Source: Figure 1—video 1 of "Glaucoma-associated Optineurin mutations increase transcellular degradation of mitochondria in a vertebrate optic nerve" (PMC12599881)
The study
The authors live-image the optic nerves of anaesthetised, immobilised Xenopus laevis tadpoles (about stage 48, 10 days post-fertilization) to ask whether disease-associated mutations in the mitophagy receptor Optineurin affect mitochondria in and around retinal ganglion cell (RGC) axons.

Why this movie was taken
It belongs to the setting-up of the imaging method, before any Optineurin variant is expressed. Two panels, both shown in red, each show an optic nerve segment. Top (labelled Mitotracker): mitochondria stained with Mitotracker Deep Red, a far-red dye injected into the eye that spreads down the axons. Bottom (labelled Tg(Isl2b:Tom20-mCherry)): mitochondria marked by a mitochondria-targeted Tom20-mCherry transgene expressed only in RGCs. Whether the two panels come from the same animal is not stated. Spinning-disc confocal, single focal plane, one image per second for 1 min. Scale bars 10 µm. The direction of the eye and brain is not marked.

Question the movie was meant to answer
How do the shape and movement of mitochondria in RGC axons look with each of the two labels?

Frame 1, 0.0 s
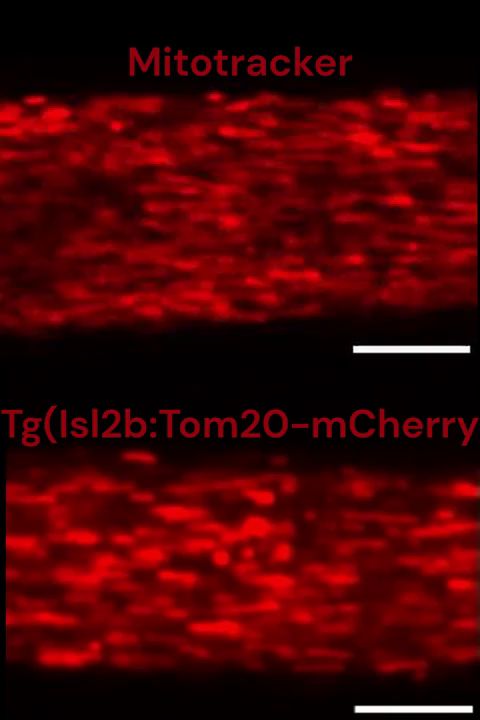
The optic nerve is a cable of retinal ganglion cell (RGC) axons linking eye to brain, and each axon needs mitochondria along its length for ATP and calcium buffering. In other neurons, kinesin motors carry mitochondria outward along microtubules and dynein returns them, while many stay docked; damaged ones can be tagged for mitophagy, where Optineurin links them to the autophagosome. No Optineurin variant is present here, so the movie probes the baseline: mitochondrial shape and movement seen with two labels. Mitotracker loads mitochondria largely according to membrane potential and could also reach neighbouring cells, whereas Tom20-mCherry is made only by RGCs and sits in the outer membrane.

In both segments, each nearly 20 µm across, the axons are packed with mitochondria, mostly rods about 1–5 µm long lying parallel to the nerve, as expected of organelles confined in thin axons. Mitotracker shows a denser, finer weave; Tom20-mCherry shows more separable rods, perhaps because of label or focal plane. A few Tom20-mCherry bodies near the middle of the nerve are round, about 1–2 µm wide. They may be rounded or swollen mitochondria, clusters, or material being degraded or shed; shape alone cannot decide. Which mitochondria are moving cannot be told from one frame.

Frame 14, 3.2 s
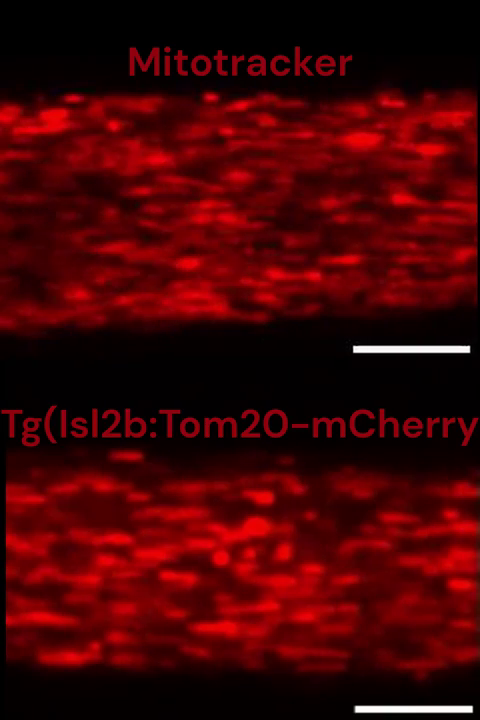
RGC axons carry some mitochondria along their length while others hold station, so transport is selective rather than a drift of the whole nerve. In the Mitotracker segment, two short mitochondria or small clusters near one edge travel 3–4 µm the same way, roughly 1 µm/s, past bright neighbours that barely shift. In the Tom20-mCherry segment, traffic already runs both ways: a separate rod at one nerve margin slides about 1 µm parallel to the axons, nearer 0.3–0.4 µm/s, while a rod at the opposite margin advances about 2.5 µm the other way, near 0.8 µm/s. These speeds fit kinesin- or dynein-driven transport in other neurons, but with eye and brain unmarked, neither motor can be assigned.

Many longer rods keep their place, probably docked or briefly paused. The round Tom20-mCherry bodies also stay put and keep their shape, so they are not fast cargo over these seconds; their identity remains open. Elsewhere in the dense Mitotracker weave, mitochondria overlap and may cross the focal plane, so brightening or lengthening there cannot be read as fusion or fission.

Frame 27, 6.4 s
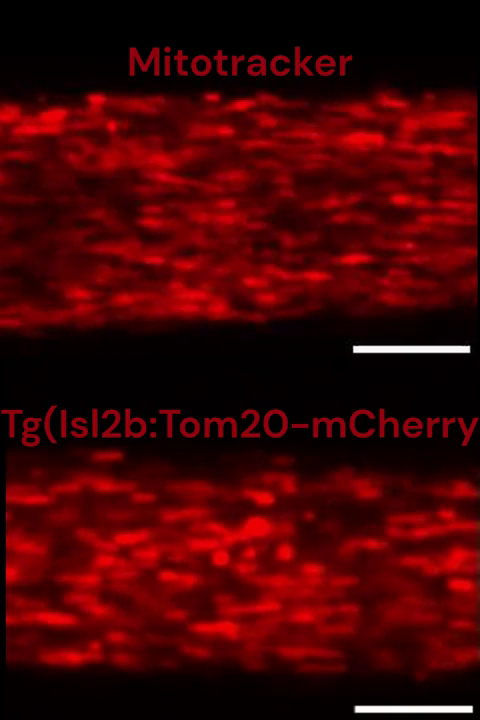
RGC axons in the Tom20-mCherry segment keep carrying mitochondria in both directions at once. The rod at the nerve margin keeps sliding, near 0.4–0.5 µm/s, while the rod at the opposite margin continues the other way. Deeper in the nerve, a compact rod shifts about 1–1.5 µm against the marginal rod's direction. Opposed movement cannot be drift of the whole nerve. It is expected if kinesin and dynein haul different mitochondria along microtubules that, in other axons, share one polarity.

Near the middle of the nerve, a short rod slides out from the end of a large bright one, covering about 2–3 µm near 0.8 µm/s. Fission would give such a piece, but so would a mitochondrion that had lain over its neighbour moving off it.

In the Mitotracker segment, mitochondria near the edge go on running in one direction, about 0.6–0.8 µm/s, past bright neighbours that stay put, probably docked. Others deeper in the weave fade or appear, and could be leaving the focal plane.

The large round Tom20-mCherry bodies remain in place. A smaller one beside them goes from oval to round, perhaps by turning or changing shape; this alone is no evidence of degradation.

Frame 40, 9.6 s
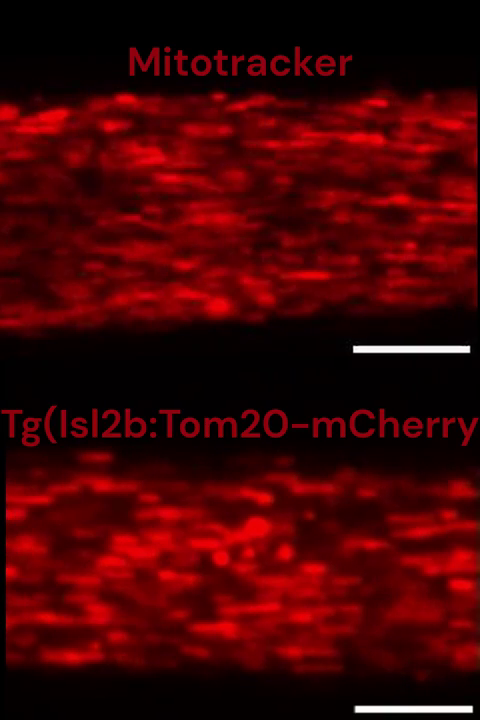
One mitochondrion in the RGC axons appears to reverse. The short Tom20-mCherry rod that had slid out from a larger one stops at about 6–7 s and returns some 3 µm over the next few seconds, rejoining its outline. A return makes fission in the previous interval less likely. In zebrafish lateral-line axons such reversals are rare (PMC5413347); a change of motor would produce one, although a second rod in a neighbouring axon cannot be excluded.

The marginal Tom20-mCherry rod covers roughly another 0.8–1.2 µm, its third interval in one direction, and the rod at the opposite margin keeps going the other way. Such sustained runs fit motors working along microtubules better than random jiggling. At the Mitotracker nerve edge, a short mitochondrion advances about 2.5 µm, near 0.8 µm/s.

Near the opposite Mitotracker edge, a stationary mitochondrion becomes a brighter, compact body about 2 µm wide as others appear to travel up to it, so overlap is likelier than swelling. Curved and oblique signal deeper in this segment does not follow the axons; it might belong to glia, which this dye could also label.

The round Tom20-mCherry bodies neither travel nor visibly change, consistent with anchored or stalled material.

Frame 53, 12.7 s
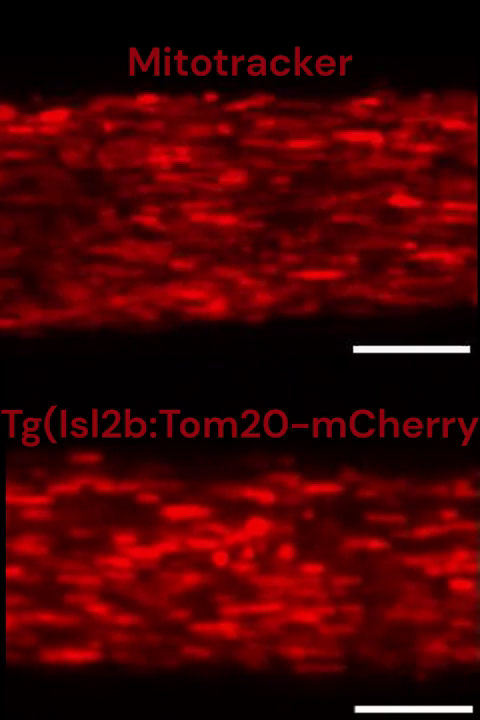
RGC axons go on moving mitochondria past many that stay put, but the runs are not at constant speed. The marginal Tom20-mCherry rod continues in its original direction yet covers only about 0.8 µm, nearer 0.25 µm/s than its earlier 0.4. The slowing could reflect motors detaching, opposing motors pulling, or the start of docking. A rod deeper inside seems to shift about 1 µm the opposite way while becoming more distinct. Farther across the nerve, another rod keeps a steady run of about 0.7 µm/s, also opposite to the marginal one. In the Mitotracker segment, a short mitochondrion at the nerve edge advances about 2 µm, near 0.6 µm/s, and others deeper in the nerve run the same way.

The compact Mitotracker body at the opposite edge dims but keeps its place. This favours a stationary mitochondrion that others briefly overlapped, rather than rounding. Pale oval outlines about 2–3 µm across, faintly present from the first seconds, persist nearer the other edge; they could be glial or swollen axonal profiles.

The round Tom20-mCherry bodies remain stationary, now through nearly 13 s.

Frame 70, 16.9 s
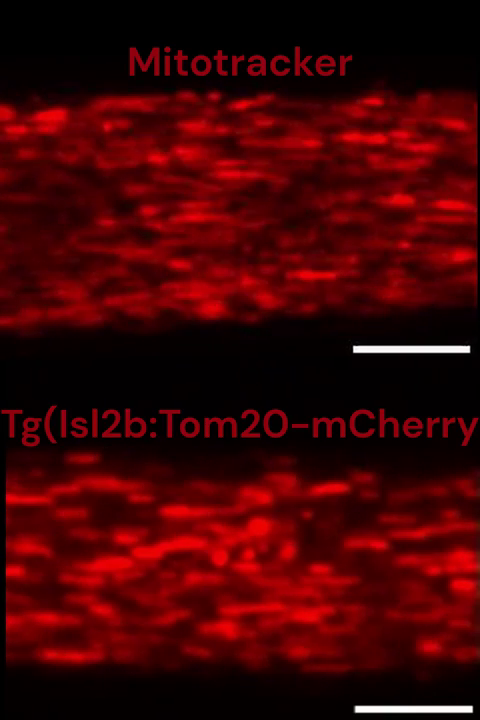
RGC axons keep mitochondria moving at individual paces. In the Tom20-mCherry segment, a short rod just inside the nerve margin travels about 2.5 µm along the axons, near 0.6 µm/s overall with slower and faster seconds, past a larger rod that stays put. The run was already under way, so it does not show a docked mitochondrion being released. The marginal rod followed earlier now covers only about 0.5 µm or less, continuing its slowdown, so it may be pausing.

Near the round bodies, rods align into an apparently continuous body roughly 6–7 µm long. Fusion is possible, but neighbouring axons overlap here, so chance end-to-end overlap is at least as likely. The round bodies themselves still hold position after nearly 17 s.

Along the Mitotracker margin, a small bright mitochondrion runs about 3 µm at roughly 0.8–0.9 µm/s past stationary neighbours, a clear case of sustained transport with this label too. The pale oval outlines remain in the same place, so whatever they belong to is stationary; their identity stays unresolved.

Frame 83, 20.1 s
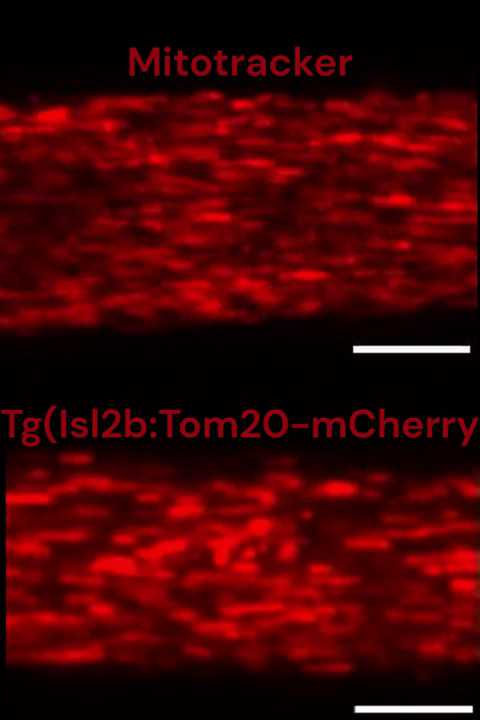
The axons' traffic reveals what the apparently continuous 6 µm Tom20-mCherry body probably was. It first reaches nearer the round bodies, then parts at about 19 s: a rod about 4 µm long stays behind while the leading portion lies against the round bodies. Such a rapid separation favours one mitochondrion sliding past another, probably in a neighbouring axon, over fusion; true fission of a single organelle is less likely but cannot be excluded, because the membranes are not resolved.

Just behind it, a straight rod becomes a thicker, humped body at about 18 s and keeps that form. Bending against an obstacle would do this, as would a second mitochondrion arriving on top. The lower round body now looks drawn out toward its neighbour, probably by overlap with the arriving rod; the bodies themselves hold their places, so mitochondria can evidently pass close to them.

In the Mitotracker segment, a long bright marginal body parts in the same way: its front portion moves off about 1.7 µm, near 0.5 µm/s, while the rear stays put. Two overlapping mitochondria, one docked and one motile, would separate like this, as would fission. Along the edge, the small bright mitochondrion continues its run at nearly 1 µm/s.

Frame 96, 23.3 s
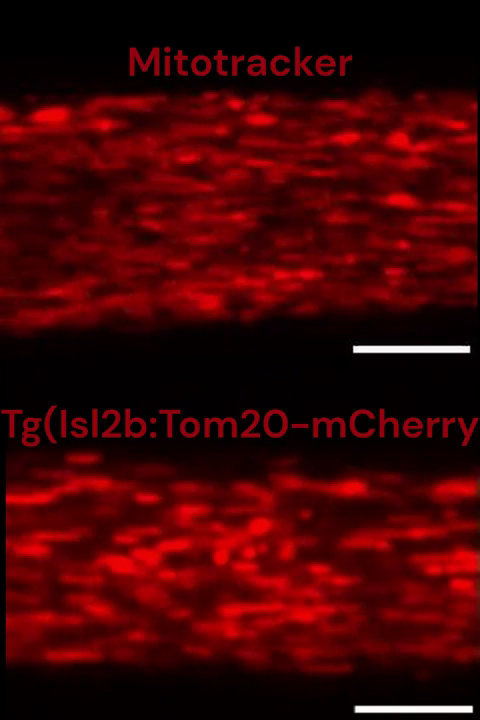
RGC axons release a mitochondrion that had been standing still. In the Mitotracker segment, a compact body stays put until about 22 s, having kept its place for at least 10 s, then sets off and covers about 2.5 µm at roughly 1 µm/s. Motor engagement or undocking would cause this, though the trigger is not visible. The front portion that left the long marginal body is now a separate compact mitochondrion, moving on more slowly while the rear portion holds station.

In the Tom20-mCherry segment, overlaps that had looked like shape changes are sorted out. The humped body resolves into two compact mitochondria with centres roughly 2–2.5 µm apart. That favours one mitochondrion having passed over another, rather than a rod bending against an obstacle. The front body may have come out of the hump, or it may be the rear of the 4 µm rod, which now looks shorter, so fission cannot be excluded. The lower round body regains its round outline as the drawn-out portion disappears, supporting the earlier reading that an arriving rod overlapped it. The round bodies have now held position for 23 s, as anchored or stalled material would.

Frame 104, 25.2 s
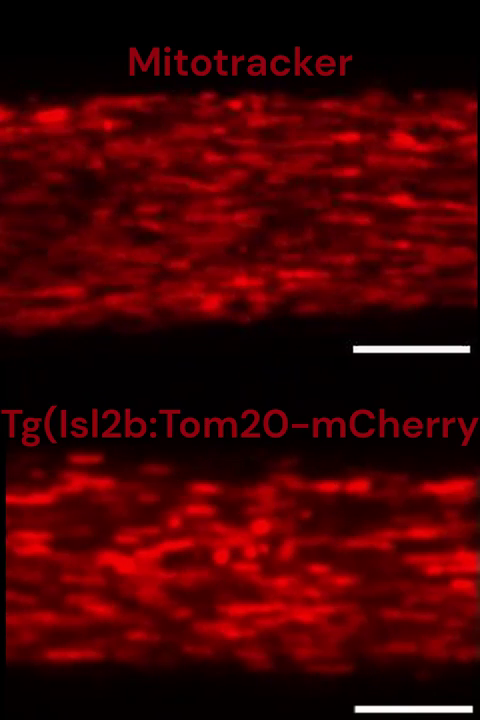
RGC axons keep sliding mitochondria past one another, so neighbours merge and part within seconds. In the Tom20-mCherry segment, the two compact mitochondria that had just resolved become bridged again at about 24 s, joining the rod ahead in a branched body roughly 7 µm long. My earlier inference that one had passed over the other is therefore less secure; repeated overlap, perhaps between neighbouring axons, remains likelier than fusion.

Closer to the nerve margin, a short rod moves forward about 0.7–1 µm while a small round body emerges from beneath its rear and shifts a similar distance the opposite way. Two mitochondria travelling in opposite directions explain this better than fission of one, though fission is not excluded. Another rod alongside moves forward at about 0.5 µm/s, while a rod farther back shifts 1.5–2 µm the opposite way, so two-way traffic is clear here.

The large round bodies stay put, although the largest looks narrower than before, perhaps by losing focus. In the Mitotracker segment, the newly released mitochondrion runs another 2 µm at about 1 µm/s and the small one at the margin keeps going, past bright marginal mitochondria that hold station.

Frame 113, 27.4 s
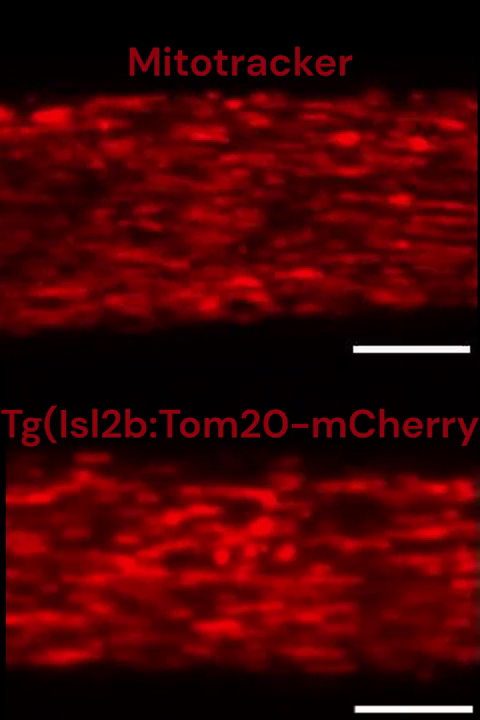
RGC axons continue to move mitochondria when the whole Tom20-mCherry view changes in a single step at about 27 s. Outlines and brightness alter across the segment far more than in any earlier second, without sideways displacement, while the Mitotracker segment does not change. Motors move individual mitochondria, so this most likely means the nerve shifted slightly in depth, bringing other axons into focus. The largest round body, which had narrowed to about 1.8 µm, regains about 2.5 µm and a neighbouring one rounds up and brightens; their narrowing was therefore probably loss of focus, not degradation. All the round bodies keep their places, as anchored or stalled material would.

The curved band about 8 µm long that appears near the margin is therefore probably several mitochondria aligned or overlapping, rather than one formed by fusion. The small round body that had emerged behind a rod now appears joined to it again, perhaps bridged by refocusing.

In the Mitotracker segment, transport is unmistakable: the released mitochondrion advances about 1.5 µm, the small marginal one about 3 µm, and another near that margin runs nearly 4 µm the opposite way at about 1.8 µm/s. Bright marginal mitochondria hold station beside them.

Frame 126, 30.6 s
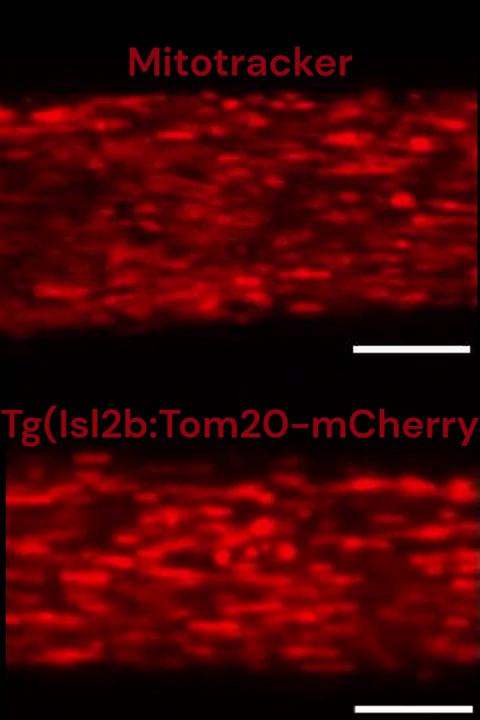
RGC axons now carry two marginal mitochondria past each other in opposite directions. In the Tom20-mCherry segment, the curved 8 µm band breaks by about 28.4 s, and from about 29 s a rod leaves its place near the round bodies, running about 3 µm along the margin at roughly 1.3 µm/s. Another rod crosses it going the other way at about 0.6–0.7 µm/s. Neither is halted where they overlap, so they probably lie in different axons, and the band was probably their alignment rather than one fused mitochondrion.

Just inside, another joined body parts: its front portion advances about 1 µm, near 0.3 µm/s, while the rear portion stays behind or extends backward. Transport past a neighbour explains this best; fission would also fit, but constricting membranes are not resolved.

The round bodies stay anchored beside this traffic through 30 s.

In the Mitotracker segment, the fast marginal runner covers another 2 µm and then stops abruptly at about 31 s, while the small bright mitochondrion passes on in the opposite direction. The mitochondrion released earlier has halted about 6 µm from where it started. Such stops suggest docking or motor release at particular sites, though nothing here marks them.

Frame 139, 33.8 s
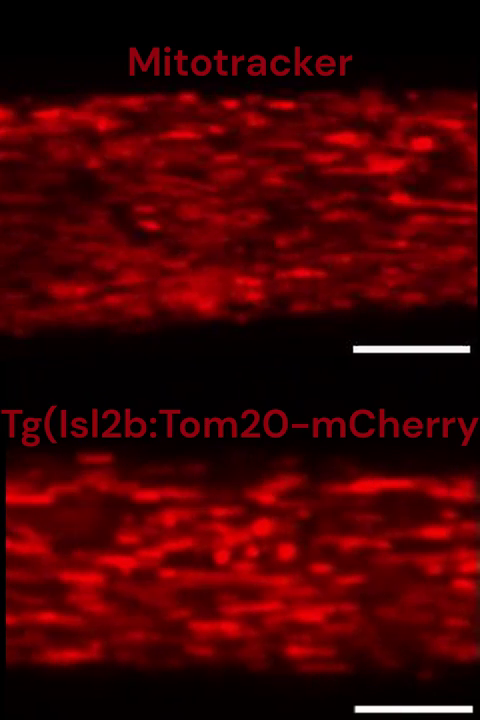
RGC axons keep both marginal runs going and, with them, regroup mitochondria that look joined. In the Tom20-mCherry segment, the rod that left the neighbourhood of the round bodies runs a further 4–5 µm at about 1.5 µm/s; it passes along the margin as a rod that seems to lengthen from about 2 to 4 µm where it overlaps others. The rod moving the other way covers about 2 µm, near 0.7 µm/s, passing level with the round bodies. Separate bright mitochondria farther along become a continuous-looking line about 8 µm long at about 32.8 s, as one mitochondrion draws up to others already there. End-to-end alignment in narrow axons explains this better than fusion.

The large round bodies hold position through 34 s, still consistent with anchored or stalled material.

In the Mitotracker segment, two mitochondria run side by side a few micrometres inside the margin at about 0.9 µm/s, probably in adjacent axons. A round body about 2 µm wide hardly moves but blends into a thin strand trailing along the axons, so its roundness may have been a rod's bright end or an overlap. Several marginal mitochondria, including the one that ran and stopped, hold station, probably docked.

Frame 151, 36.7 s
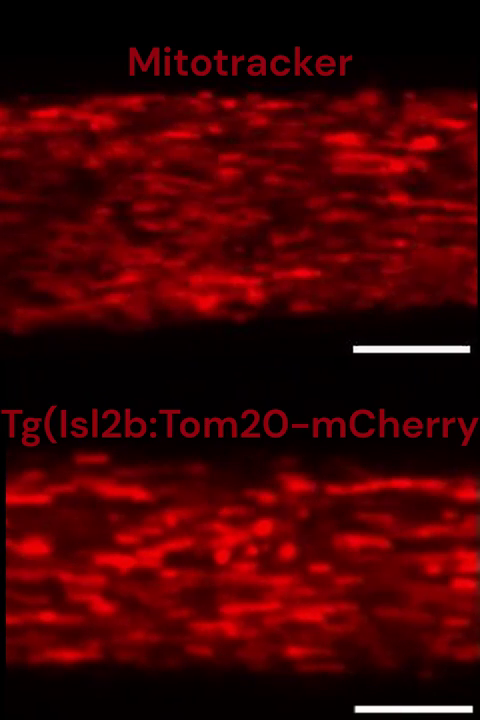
RGC axons bring one marginal run near its end while another continues the opposite way. In the Tom20-mCherry segment, the rod running away from the round bodies covers a further 3 µm or so, averaging about 1 µm/s with a brief pause near 35 s, and ends against the mitochondrion behind it. It has now travelled about 10 µm, much farther than a change of focus could mimic, so motor-driven transport is secure here.

Nearer the round bodies, an oblique marginal body parts at about 34.8 s into two compact pieces some 2.5 µm apart. One is a rod that keeps its place; the other is the mitochondrion moving the other way, which slides off it and goes on at about 0.5 µm/s. Fission is therefore unlikely. The continuous-looking marginal line persists and now seems nearer 11 µm, probably aligned mitochondria, although its persistence makes one long mitochondrion harder to exclude. The round bodies remain anchored through nearly 37 s.

In the Mitotracker segment, several bright rods hold station, probably docked. The two mitochondria running side by side advance another 2 µm or so and now look like parallel strands beside a stationary rod.

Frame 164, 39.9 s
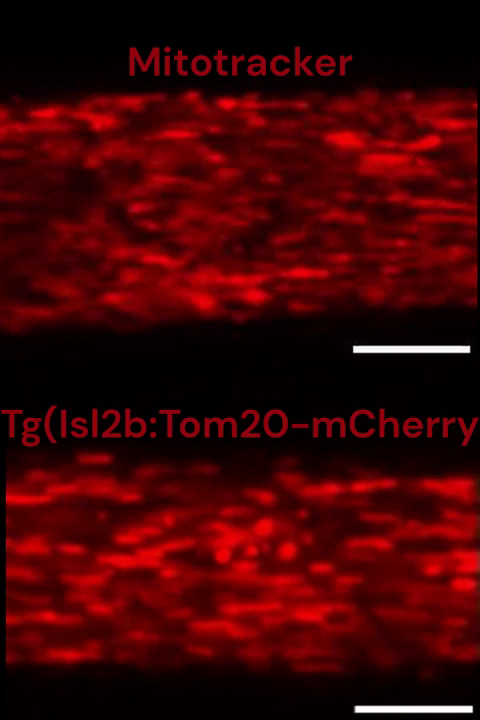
RGC axons run a moving mitochondrion up to the continuous-looking marginal line. In the Tom20-mCherry segment, the rod coming from the side of the round bodies reaches the near end of the line at about 38 s, just as the line breaks up into a front and a rear portion with a dim gap between them. This weakens the case for one long mitochondrion left open last time, and favours rods lined up end to end, some moving and some still, in neighbouring axons. Fission could leave such a gap too. The round bodies stay anchored through 40 s, though the largest has narrowed to about 1.7 µm, probably by slipping out of focus again.

In the Mitotracker segment, a bright mid-nerve mitochondrion that had held its place since about 20 s sets off at about 38 s, advancing over 1 µm by 40 s: another pause ended by a run. A compact mitochondrion near one margin gains a thin curved tail reaching toward its bright neighbour. Tethering or fusion would look like this, but a separate thin rod overlapping it is likelier. Just inside, the two side-by-side mitochondria overlap into one compact patch as they travel on by about 2 µm.

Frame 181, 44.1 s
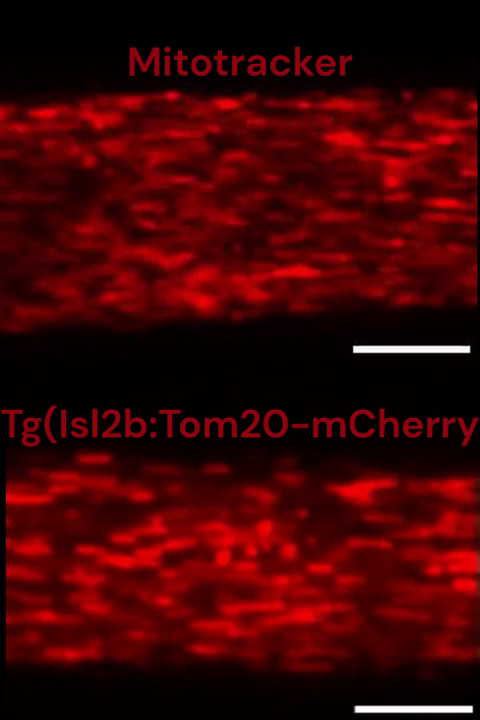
RGC axons now slide the moving rod alongside a stationary one. In the Tom20-mCherry segment, the broken marginal line loses its gap as the rod that came from the side of the round bodies advances about 3 µm, near 0.8 µm/s, and its trailing end draws away from them. It runs onto a thin rod that stays put, giving a shorter, thicker, wedge-shaped body about 5–6 µm long. Fusion or contraction of one organelle is less likely but not excluded, and other mitochondria change together at about 44 s, so slight refocusing may add to the final shape. The round bodies hold position through 44 s.

In the Mitotracker segment, the compact mitochondrion drifts a further 1 µm or so from its bright neighbour, while the thin rod that looked like its tail stays between them. That independence weakens tethering or fusion. The side-by-side mitochondria move on and their patch breaks up, leaving pieces stacked across the nerve, probably in adjacent axons. The mid-nerve mitochondrion keeps running at about 0.5 µm/s, while a faint, thin one passes the opposite way at about 1.3 µm/s. The bright neighbour stays put, probably docked.

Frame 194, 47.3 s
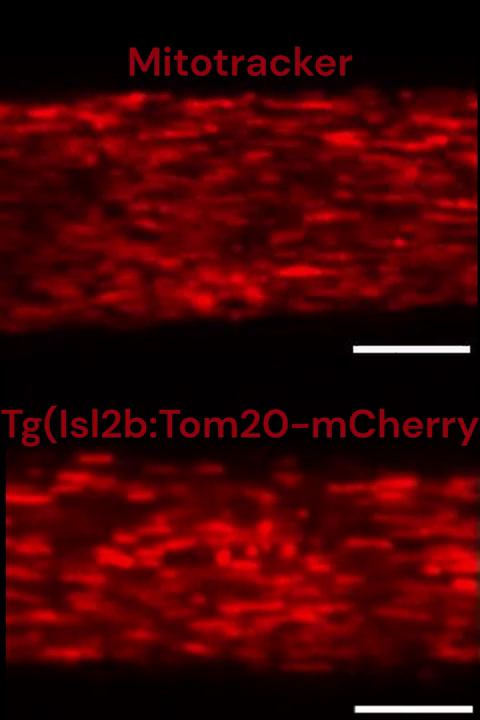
RGC axons now pull apart the two mitochondria that formed the marginal wedge in the Tom20-mCherry segment. Its thick part continues away from the round bodies by roughly 2.5 µm, near 0.8 µm/s as before, passing along a thin rod whose end nearer those bodies stays almost in place. By 47.3 s a slender rod trails a compact body at least 3 µm long. This supports the earlier reading of one mitochondrion sliding past another, probably in a neighbouring axon, and weakens fusion or contraction. A run sustained over more than 10 µm suits motor-driven transport, and nearby rods that hold station argue against drift of the nerve.

The round bodies remain anchored through 47 s, although the largest keeps narrowing, probably as it leaves focus. Beyond them, another rod approaches along the axons from the opposite direction.

In the Mitotracker segment, the stacked pieces dissolve by about 45.6 s while the bright marginal mitochondrion and a long rod near the opposite edge stay put, probably docked. A mid-nerve mitochondrion runs about 4 µm at more than 1 µm/s up to a stationary rod, and the faint thin one continues the other way at a similar speed.

